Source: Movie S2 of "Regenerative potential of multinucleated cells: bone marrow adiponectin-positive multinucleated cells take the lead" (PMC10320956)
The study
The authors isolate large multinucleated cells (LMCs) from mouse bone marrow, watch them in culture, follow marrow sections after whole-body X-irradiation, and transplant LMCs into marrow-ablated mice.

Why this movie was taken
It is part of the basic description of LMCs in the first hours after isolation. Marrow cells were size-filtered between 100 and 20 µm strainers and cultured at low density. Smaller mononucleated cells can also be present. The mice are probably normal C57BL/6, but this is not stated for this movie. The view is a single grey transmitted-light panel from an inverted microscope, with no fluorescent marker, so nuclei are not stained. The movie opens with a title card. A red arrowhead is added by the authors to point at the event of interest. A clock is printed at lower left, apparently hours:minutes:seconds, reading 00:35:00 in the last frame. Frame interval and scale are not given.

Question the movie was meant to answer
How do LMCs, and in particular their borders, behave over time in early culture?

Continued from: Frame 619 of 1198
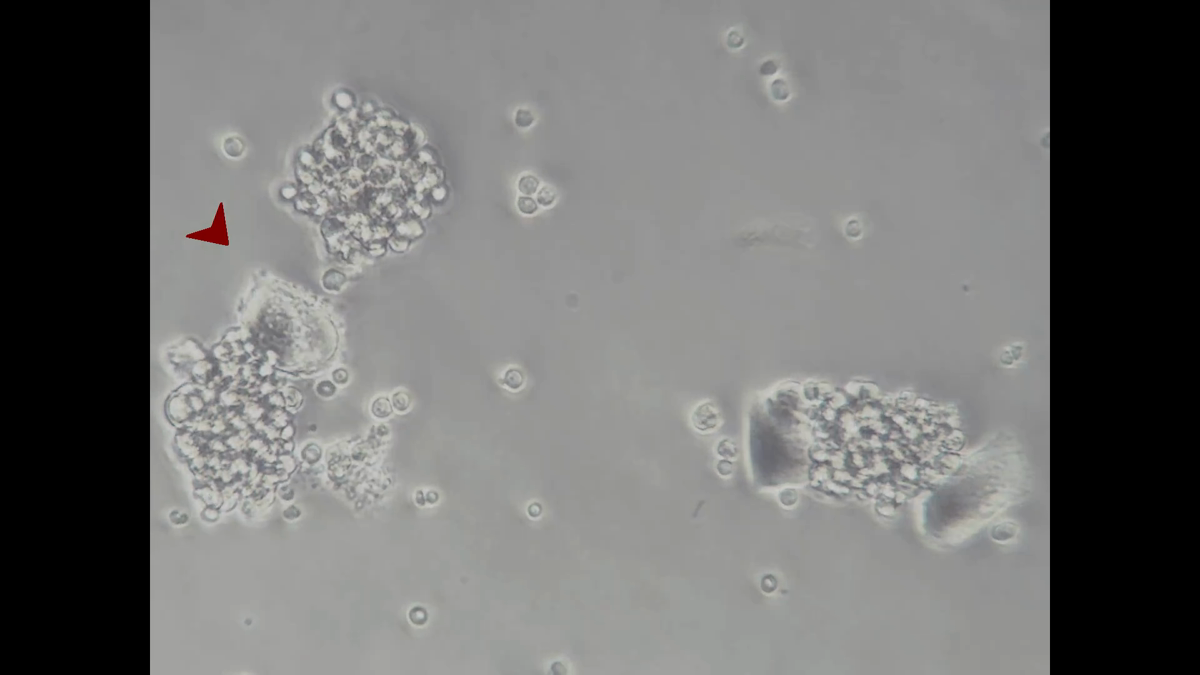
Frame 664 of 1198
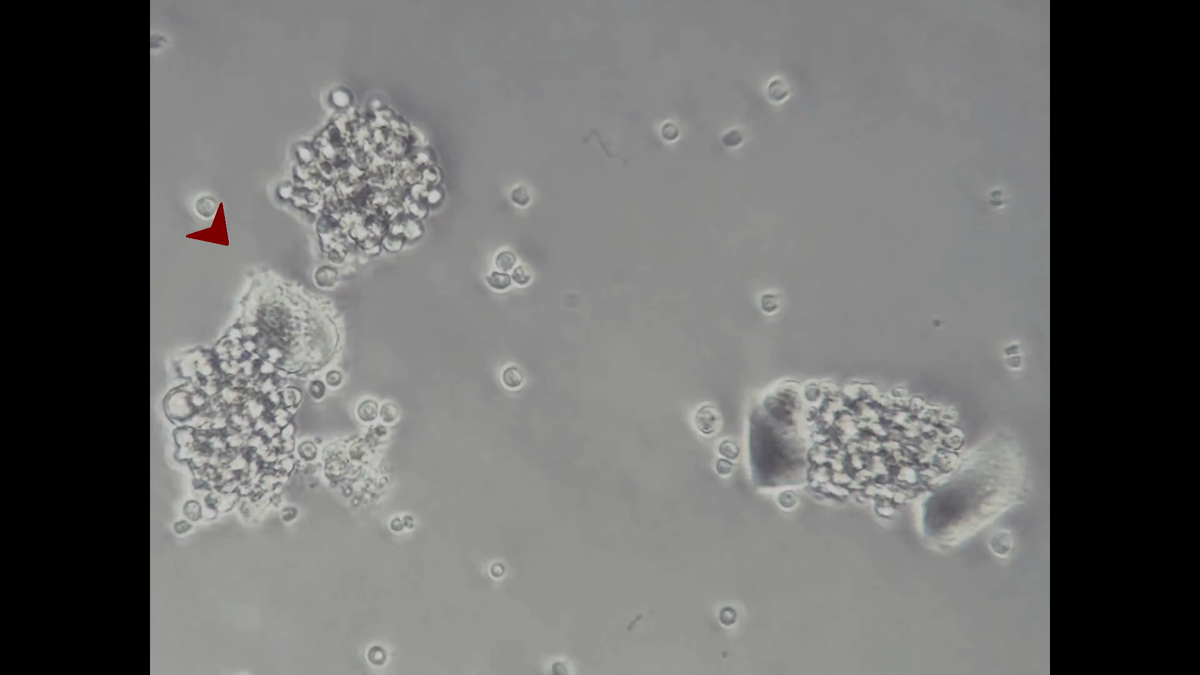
The probable giant cell holds its broad pale corner and edges it out only slightly. Over about a minute and a half, if the clock runs evenly, the corner looks slightly blunter but does not retract, while small knobs persist along the adjoining free edge and the main body stays in place. This fits a slowly growing, actin-supported margin, with the knobs as small protrusions or blebs on its rim. The crescent looks more textured, perhaps from movement in overlying ruffles, but a slight focus change could also do this.

On the left-hand mass, the pale upper lobe is drawing back toward the border and gives way to a more divided group of rounded units. A lobe that took minutes to grow and minutes to withdraw is slow for an ordinary bleb, so a retractable pseudopod or a shifting cell fits better.

The free trio travels and turns together, and one member briefly elongates before rounding somewhat; it may be changing shape actively or tumbling. In contrast, a dark free cell drifts away from a stationary neighbour, so that contact was loose. Small cells beside the giant remain separate, with no visible fusion.

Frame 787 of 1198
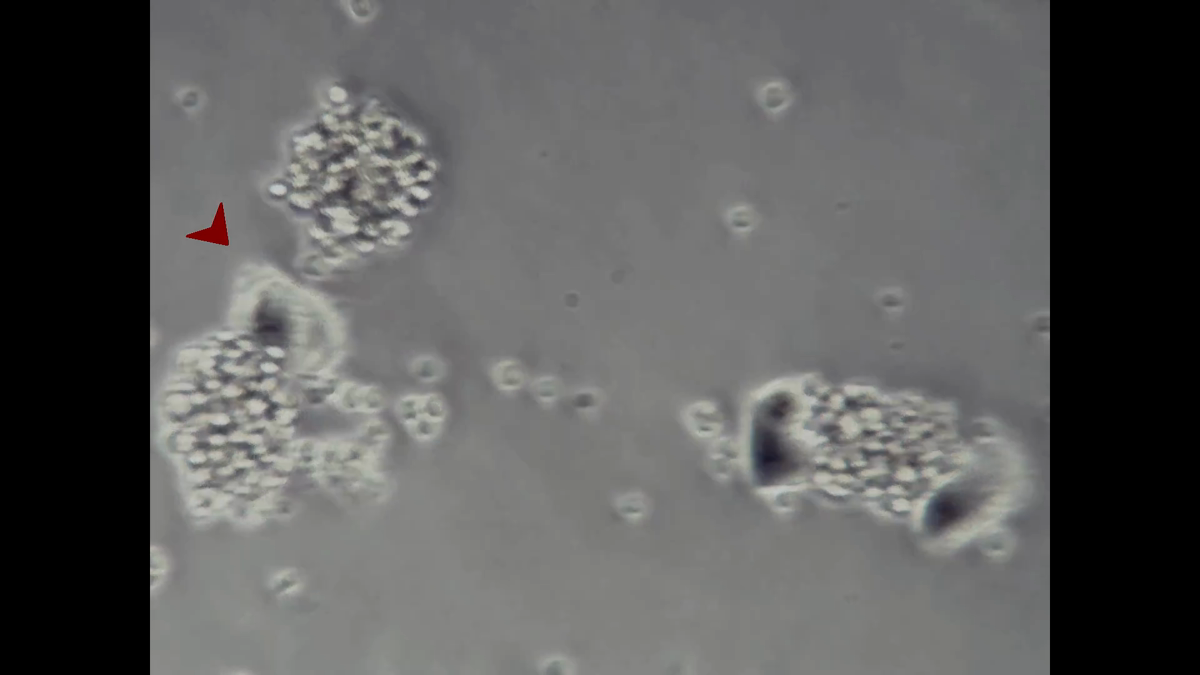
The probable giant cell pushes its upper corner out as a broad, thin sheet while its body stays put. Over roughly four minutes, with 20:00 passing on the way, the corner's edge advances by about half a small-cell diameter, bringing the total since clock zero to nearly two, and a clear layered margin opens around the granular interior. This is the first part of the border that deserves the name pseudopod: broad at its base, directed one way and not withdrawn. Its slow pace fits actin assembly under a flattening margin better than blebbing. By the end the spikes seem lost and the interior darker, but every structure defocuses together, so this is not retraction.

The left-hand mass's pale lobe finishes withdrawing; a smaller rounded knob then stands out near the same place and becomes less distinct. A small cell at its lower edge appears to come loose and drift off.

The small cells between the giant and the ragged body shift into a loose chain, and the trio drifts in beside them still joined. Other free cells drift the same way past a nearly stationary one, so passive flow with uneven adhesion explains this gathering better than recruitment. No fusion is visible.

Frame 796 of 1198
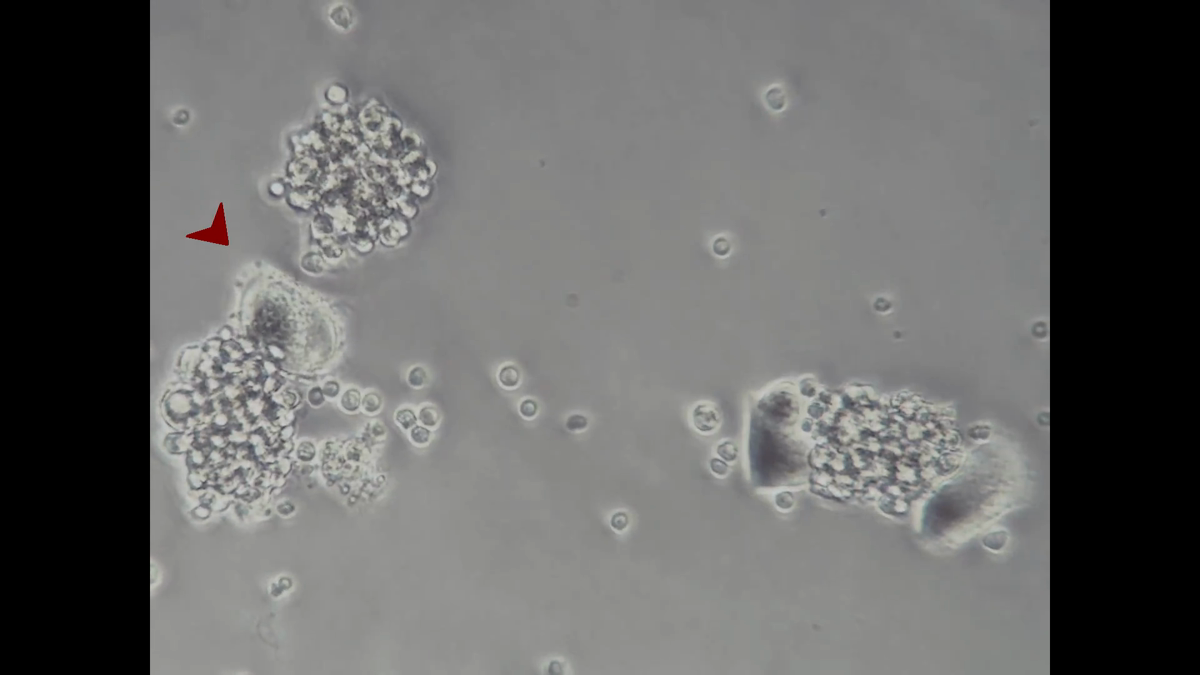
The probable giant cell still has its broad, layered upper margin and its fringe, confirming that the apparent loss of spikes was only defocus. Once focus returns, tiny knobs stand along its free edge and upper corner, its interior is granular again, and the margin then barely changes. If the clock runs evenly, the interval lasts only about 18 seconds, so a border advancing as slowly as this one would not be expected to move visibly. The absence of rapid swelling again fits an actin-supported sheet, though stalled small blebs remain possible for the individual knobs.

The mulberry-like masses show many rounded units with complete outlines. A large, clear one on the left-hand mass's outer edge keeps its size, so it is either a cell or a stable bleb, not one in rapid expansion.

The small cells in the chain beside the giant have separate outlines, so they have gathered there without visible fusion. They and the trio hardly move while a lone cell drifts steadily past, again pointing to passive flow and uneven adhesion.

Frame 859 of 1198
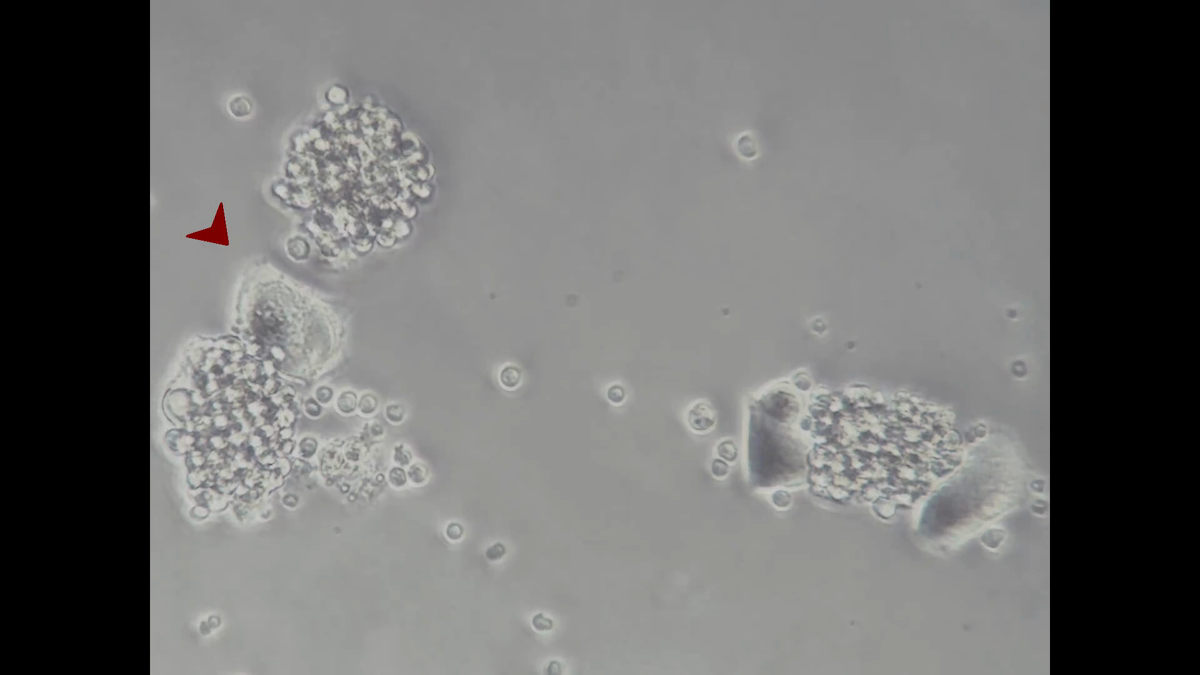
The probable giant cell pauses with its broad upper margin held out and its body in place. Over about two minutes, if the clock runs evenly, the rim at the corner looks slightly smoother but neither advances nor retracts measurably, while fine projections remain on the free side. A margin that can stand extended without collapsing is probably supported from within or stuck to the dish.

The clearest event is beside the upper mass, where the small cell at the lower tip shifts up and outward along the lower edge by about its own diameter. Free cells drift downward, and the mass itself turns by no more than about 2°, so neither flow nor rotation of the mass explains this. Crawling is the likeliest cause, although pulling by a local contact or rearranging surface is possible.

A lone cell drifts up to the end of the small-cell chain and stops, probably by adhesion. The trio turns as it settles against the ragged body, and one member becomes angular, by active shape change, stress or tumbling. The outlines stay separate, so this is clustering, without visible fusion.

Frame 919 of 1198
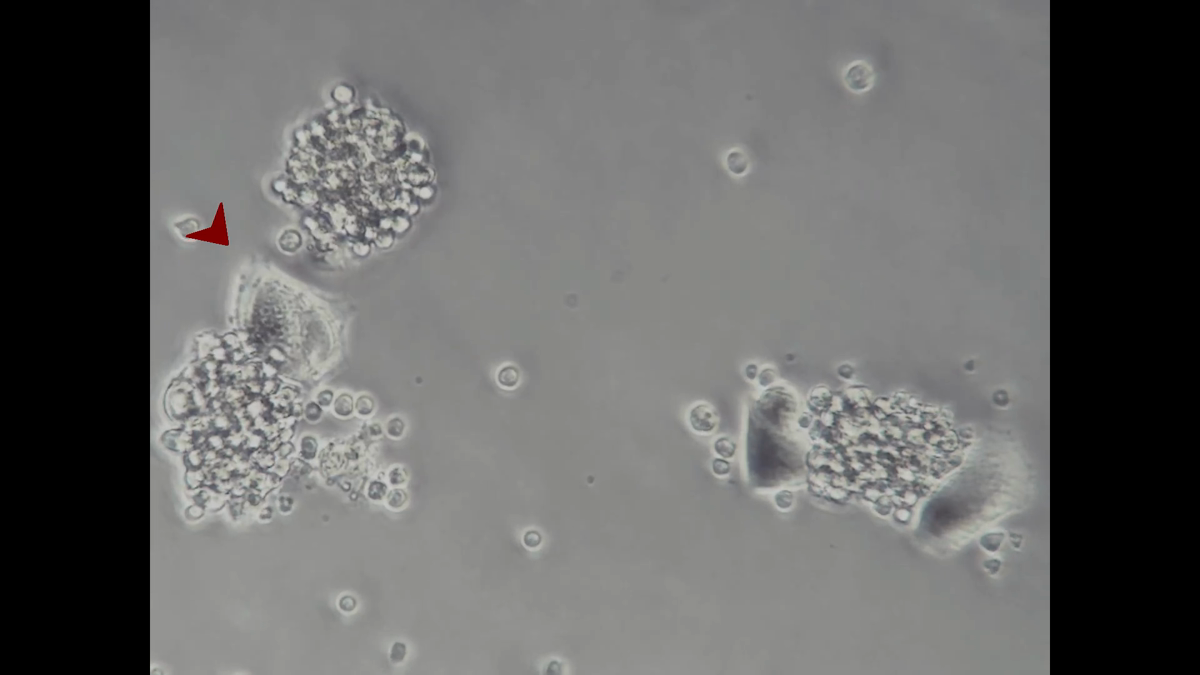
The probable giant cell resumes a small advance of its broad upper margin. Over about two minutes, with 25:00 passing on the way, the corner changes from a knobbly peak to a blunter, clearer, layered margin and its edge moves out slightly, while fine points persist on the free sides and the granular body stays put. Taken with the earlier advance, the corner now stands about two small-cell diameters beyond its position at clock zero, so this is a broad, sheet-like pseudopod. Slow actin-supported growth fits better than a bleb.

The small cell below the upper mass edges outward and slightly upward until a gap opens, while a free cell nearby drifts down past it. The mass barely turns, so crawling remains the likeliest cause.

The trio slides to the underside of the ragged body yet stays joined. Its granular member presses into that body's edge and puts out thin projections over it, which suggests an active, adherent cell. Small cells also gather around the right-hand mass. Their outlines remain separate, so uneven adhesion during drift still explains most of this better than fusion.

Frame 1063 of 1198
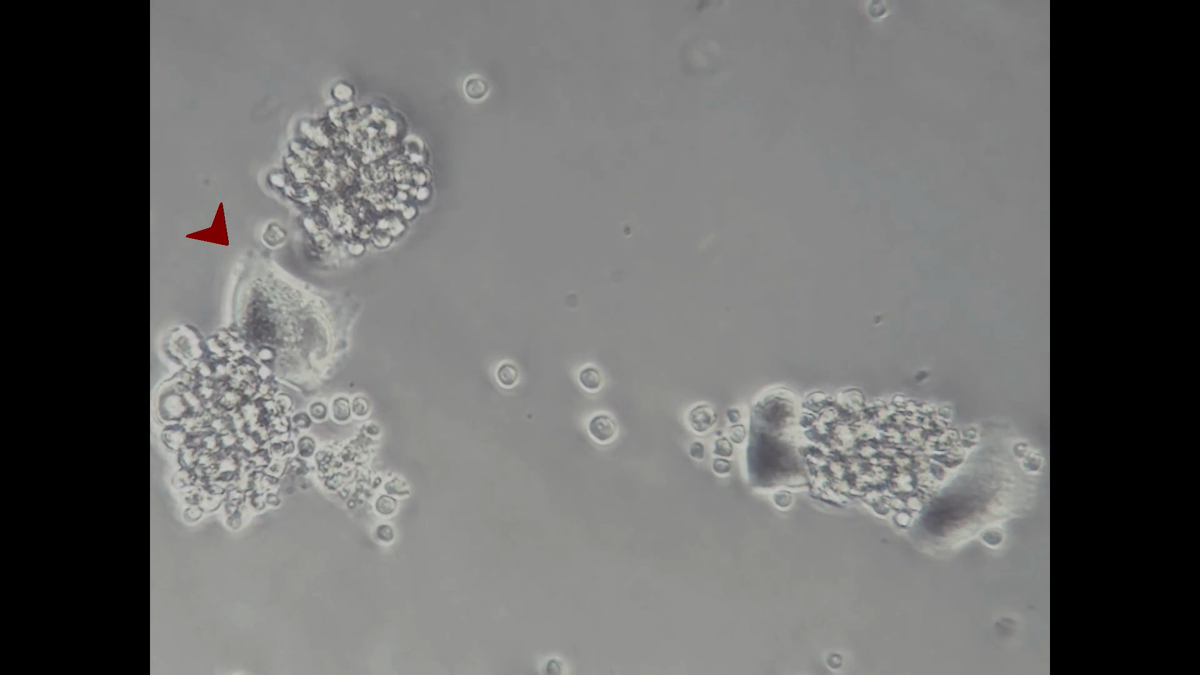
A granular member of the trio leaves its two partners and works its way across the ragged body, covering about three small-cell diameters in just under five minutes. Its outline flattens but can be followed against the granules, and its partners stay behind, so drift cannot account for it. It is probably a motile marrow leukocyte passing over, under or through the ragged body. Passage through is conceivable: marrow neutrophils can cross megakaryocytes within minutes and leave intact, called emperipolesis [PMC6494422]. No fusion is shown.

The left-hand mass pushes out a large pale lobe again, on the flank that carried the earlier one. A low pale shoulder rises by about a small-cell diameter in about a minute, then rounds up and persists for about two more. No free cell joined it. This favours a bleb or pressure-driven pseudopod, with a cell shifting out of a clump still possible.

The giant cell's body stays put while its layered margin widens slightly at the upper corner and on the free side, where fine points become more distinct, fitting slow actin turnover.

The small cell below the upper mass edges farther out and turns angular, supporting crawling.

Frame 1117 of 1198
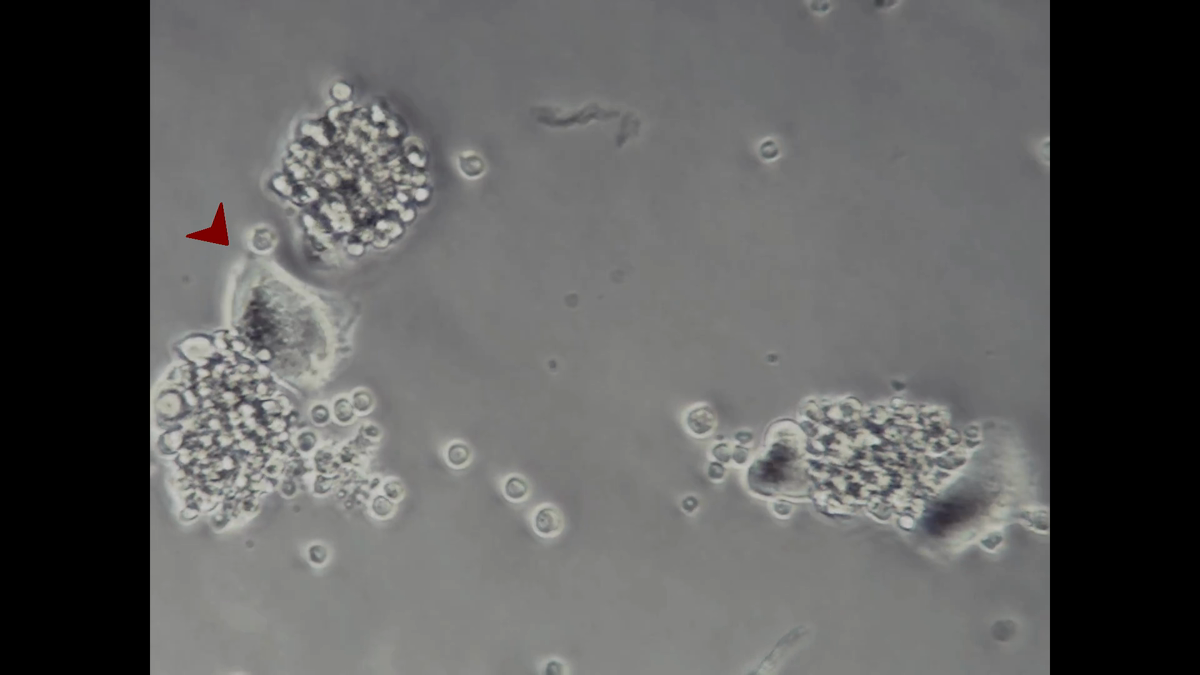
The block at the inner end of the right-hand mass abruptly loses its straight edge: it stays square for well over a minute, then draws in within about 16 seconds, most of it in the first few, leaving a heart-shaped outline. Part of that outline is not new, because the rounded body that has sat on the block's upper corner since clock zero remains as its upper lobe. The collapse is too fast for crawling. Loss of an adhesion followed by recoil of a tensed actomyosin cortex or sheet would fit, if the block is a cell; tipping of a stiff fragment could look similar. A loose strand reached the opposite end of the mass in the same few seconds but never touched the block, so mechanical disturbance through the mass is only a possibility.

On the left-hand mass, the pale lobe shrinks and flattens by the end, as a bleb or retractable pseudopod would.

The giant cell keeps its body and layered rim in place. The small cell near its upper corner moves slightly outward and rounds up. The cell crossing the ragged body reaches its far side with an outline still visible, which argues against fusion. Elsewhere, single cells leave the ragged body and the right-hand cluster.

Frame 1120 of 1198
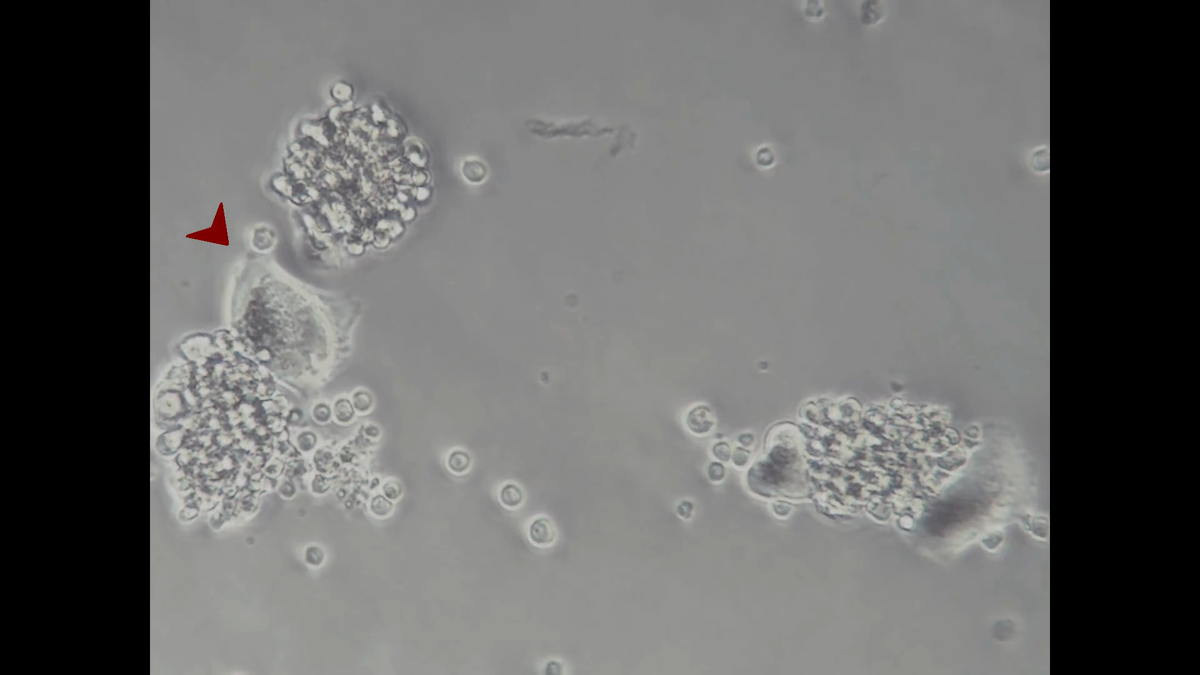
The large bodies hold their shapes over this interval, which lasts only about six seconds if the clock runs evenly. The heart-shaped body at the right-hand mass keeps its new smooth border, so its abrupt change has at least briefly given way to a stable shape. A tensed cell that has finished recoiling would fit, but so would a stiff fragment come to rest after tipping.

The pale lobe on the left-hand mass stays flattened without re-expanding, and the giant cell keeps its layered rim and the fine points on its free side. Its interior looks paler, but the other bodies lighten too, so this is a contrast change, not loss of cell contents.

Most free cells continue downward and slightly left, while the chain beside the giant cell and the pair on the ragged body barely move. This again fits passive drift past weakly adhering cells, with no visible fusion.

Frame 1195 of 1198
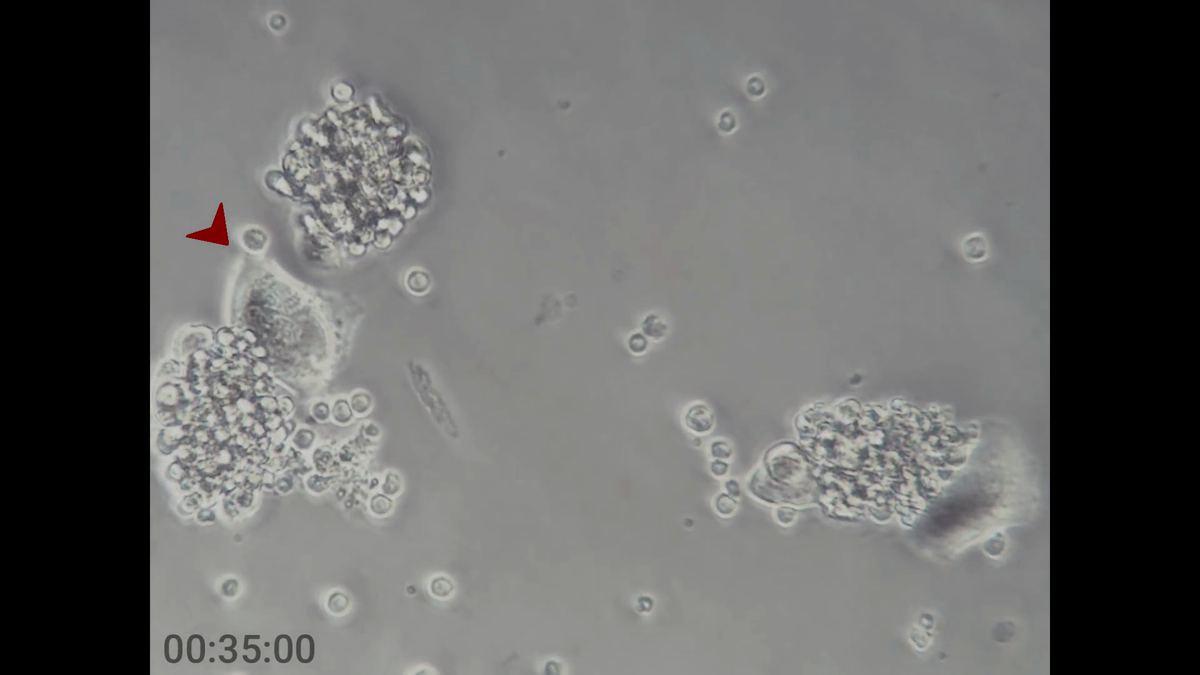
A small round cell comes out of the upper mass's left edge. It appears inside the outline as a granular unit, bulges out within about 20–30 seconds, slides down the outside and presses against a bright knob, so that knob and cell together look like a teardrop. Nothing drifted in from outside first, so the cell came from within, above or beneath the mass. Crawling out of a clump, budding or exit from a large host cell all fit, and without a nuclear stain they cannot be separated.

The body at the inner end of the right-hand mass keeps softening from a heart to a tapered outline as its dark interior clears. The rounded structure now seen in it is probably the body that sat on its corner from the start, not a new vacuole or a demonstrated nucleus.

The left-hand mass's pale lobe rounds up again, as repeated pressure-driven protrusion would do. The giant cell keeps its broad layered margin extended at the upper corner and a ruffled skirt on the free side, with its body in place.

Free cells drift past the held small-cell chain. At 35 minutes, the movie supports dynamic borders, but not multinuclearity, fusion or one mechanism for all bodies.

